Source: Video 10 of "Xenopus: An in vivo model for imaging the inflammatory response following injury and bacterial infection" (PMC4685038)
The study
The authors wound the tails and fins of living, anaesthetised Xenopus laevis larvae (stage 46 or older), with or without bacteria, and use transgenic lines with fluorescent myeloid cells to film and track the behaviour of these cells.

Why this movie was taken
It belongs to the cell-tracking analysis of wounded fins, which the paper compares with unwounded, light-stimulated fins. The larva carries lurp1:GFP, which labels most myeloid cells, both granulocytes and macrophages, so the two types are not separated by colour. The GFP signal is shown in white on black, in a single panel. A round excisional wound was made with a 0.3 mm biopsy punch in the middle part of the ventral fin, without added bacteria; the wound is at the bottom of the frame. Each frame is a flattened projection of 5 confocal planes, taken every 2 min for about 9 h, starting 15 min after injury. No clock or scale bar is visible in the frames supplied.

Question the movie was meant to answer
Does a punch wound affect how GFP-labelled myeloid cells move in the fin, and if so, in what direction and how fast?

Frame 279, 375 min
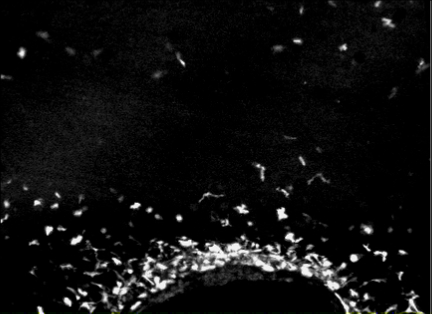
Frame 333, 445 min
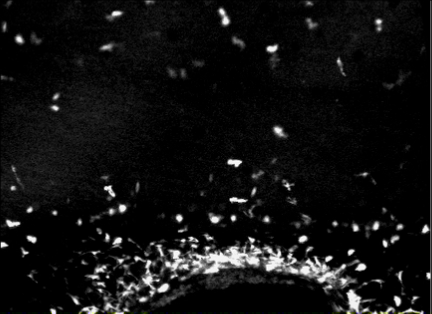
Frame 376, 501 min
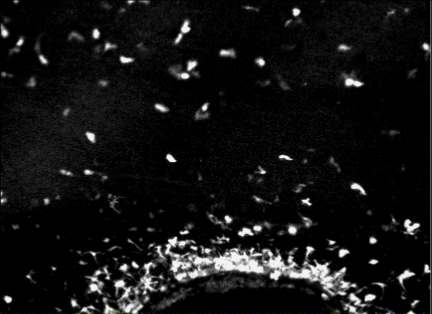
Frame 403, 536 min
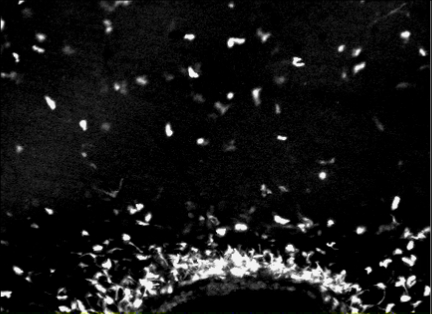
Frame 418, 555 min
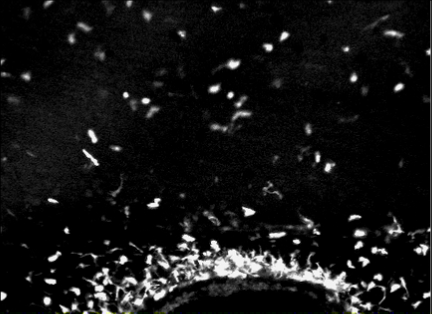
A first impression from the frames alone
Late, bright, fast myeloid cells fill the trunk in two opposed streams. Seen: after about 375 min bright cells leave the band trunkward while others enter from the far side and move woundward; by 555 min directions are mixed. Inference: repulsion from the wound cannot explain both streams, so a general rise in motility with a weak cue fits better. Causes could be systemic mobilisation, accumulated imaging light, or recovery from or change in anaesthesia.

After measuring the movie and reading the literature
Late two-way spread of immune cells after wounding
In the one tadpole filmed, immune cells in the muscle region beside a clean fin wound sped up and refilled that region after about six hours, some coming from the wound side and some from the far side, a pattern that wandering cells could largely produce without a directional signal, although the cause is untested.

The tests that would settle the cause could not be run: there is no unwounded larva imaged for nine hours, no wounded larva kept dark, and no photoconversion. What follows is one larva in one movie.

Myeloid cells are expected to run to a wound and later leave it. The first part is plain: band cells drift to the wound at 0.33 +/- 0.03 px/min between 55 and 135 min (395 segments). Meanwhile the muscle region beyond the band loses bright cells.

Later it refills. Motion rises nearly fivefold between 355 and 495 min and bright area returns from 0.35% to 1.6%. Speed is higher late in 5 of 5 strips, but gradually: near the band it had risen by 95-255 min, in the far strip by 255-375 min, with a peak of 2.05 px/min at 455-515 min. The strip nearest the band does not gain bright cells late.

At 455-515 min the far strip drifts to the wound (17 tracks) and the near strip away (23 tracks), both intervals excluding zero. Six tracks cross from the band region into the trunk and four come down from the far edge. Crossings support the stream leaving the band (10 of 12) better than the far one (14 of 22). Focus drifted into muscle, but was stable before most of the influx.

A simulated population walking without a directional signal, entering from both edges, gives the same opposed signs and similar sizes at the two ends. So opposed streams do not by themselves need repulsion, nor show a weak cue. Yet the strips in between (6 and 9 tracks) move away more strongly than simulated, and y 130-170 still does after 515 min (13 tracks). A bias away from the wound remains possible; the simulation inputs were my choice.

The cause of the motility is untested. The paper reports that 488 nm pulses every 2 min mobilise cells after 2 h without direction, and this larva was imaged every 2 min for nine hours. Wound-driven mobilisation fits equally. None of 5 other movies reaches this period in a sterile or unwounded larva; mmc14 and mmc8 still drift woundward at their ends.

Fig. 5 shows woundward tracks, without this phase in the panels seen. Zebrafish work already reports diffusive dispersal and faster trunk neutrophils after tail injury. What is left is a Xenopus case of a known kind, with entry from both sides and late timing.

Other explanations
1. A bias away from the wound for cells leaving the band (15%). For: y 130-170 exceeds the simulation and stays away after 515 min; 10 of 12 and 5 of 5 crossings are away. Against: the far strip moves the other way, and entry from the band alone predicts the sign. Untested: direction after entry.

2. Renewed attraction of far cells to the wound, with separate departure from the band (20%). For: far drift excludes zero at 455-515 min (17 tracks); mmc8 shows wide influx drifting to its wound (146 segments). Against: far drift includes zero after 515 min, and far crossings are only 14 of 22 toward the wound.

3. Focus change as main cause (10%). For: muscle texture appears. Against: background is stable while motion rises nearly fivefold; 6 tracks cross continuously from the band region. It may explain part of the earlier fading of cells.

4. Accumulated light is a cause within the preferred explanation. The needed control is not supplied as a movie.

5. Anaesthesia or temperature: no test in the data. Heat shock raises random neutrophil motility in zebrafish (PMC3868611, abstract only).

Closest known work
Nearest: PMC3413999 (opened). Zebrafish tail wound; neutrophils arrive by drift and leave by zero-drift diffusion. Same: directed arrival, then undirected dispersal over hours. Left as new: Xenopus, entry from the far side at the same time, and a speed rise in the adjoining muscle region that is largest after six hours.

PMC7604347 (opened): trunk neutrophils speed up after tail transection (1.5-8 h) with unchanged meandering; distal cells are recruited later. This already covers a remote speed rise without added direction, so little remains new except timing and species.

PMC6856356 (opened): Cxcr2 sustains random, bidirectional motion and dispersal; a possible mechanism, untested here.

PMC4661044 (opened): reverse-migrated neutrophils have an activated shape; no trunk time course in passages read.

PMC4685038 (source, opened): undirected light-induced migration without a wound.

Abstracts only: PMC7033733, PMC3868611, PMC8718804.

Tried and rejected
Rejected as sole causes: duplicate frames or splices, tissue drift, focus drift. The first, tight-gated tracker fragmented fast cells; 10-min displacements replaced it.

Results against or not helping my reading: the strip nearest the band loses bright objects late; near-strip speed rose already at 95-255 min, so no sharp switch; far-strip speed fell after 515 min; y 90-130 and 130-170 drift away more than simulated; motion stays superdiffusive to 24 min. Solidity and circularity changed little, so no change of cell type is claimed.

Other movies: mmc14, infected, still drifts to its wound in its last third (+2.06 +/- 0.24 px/frame, 251 segments), as does mmc8 in its last third, so loss of bias is not seen in them. mmc13 drifts in x toward its wound but not in y (timestamps 120-236 min). mmc6 was viewed, not measured. mmc9 ends at 74 min.

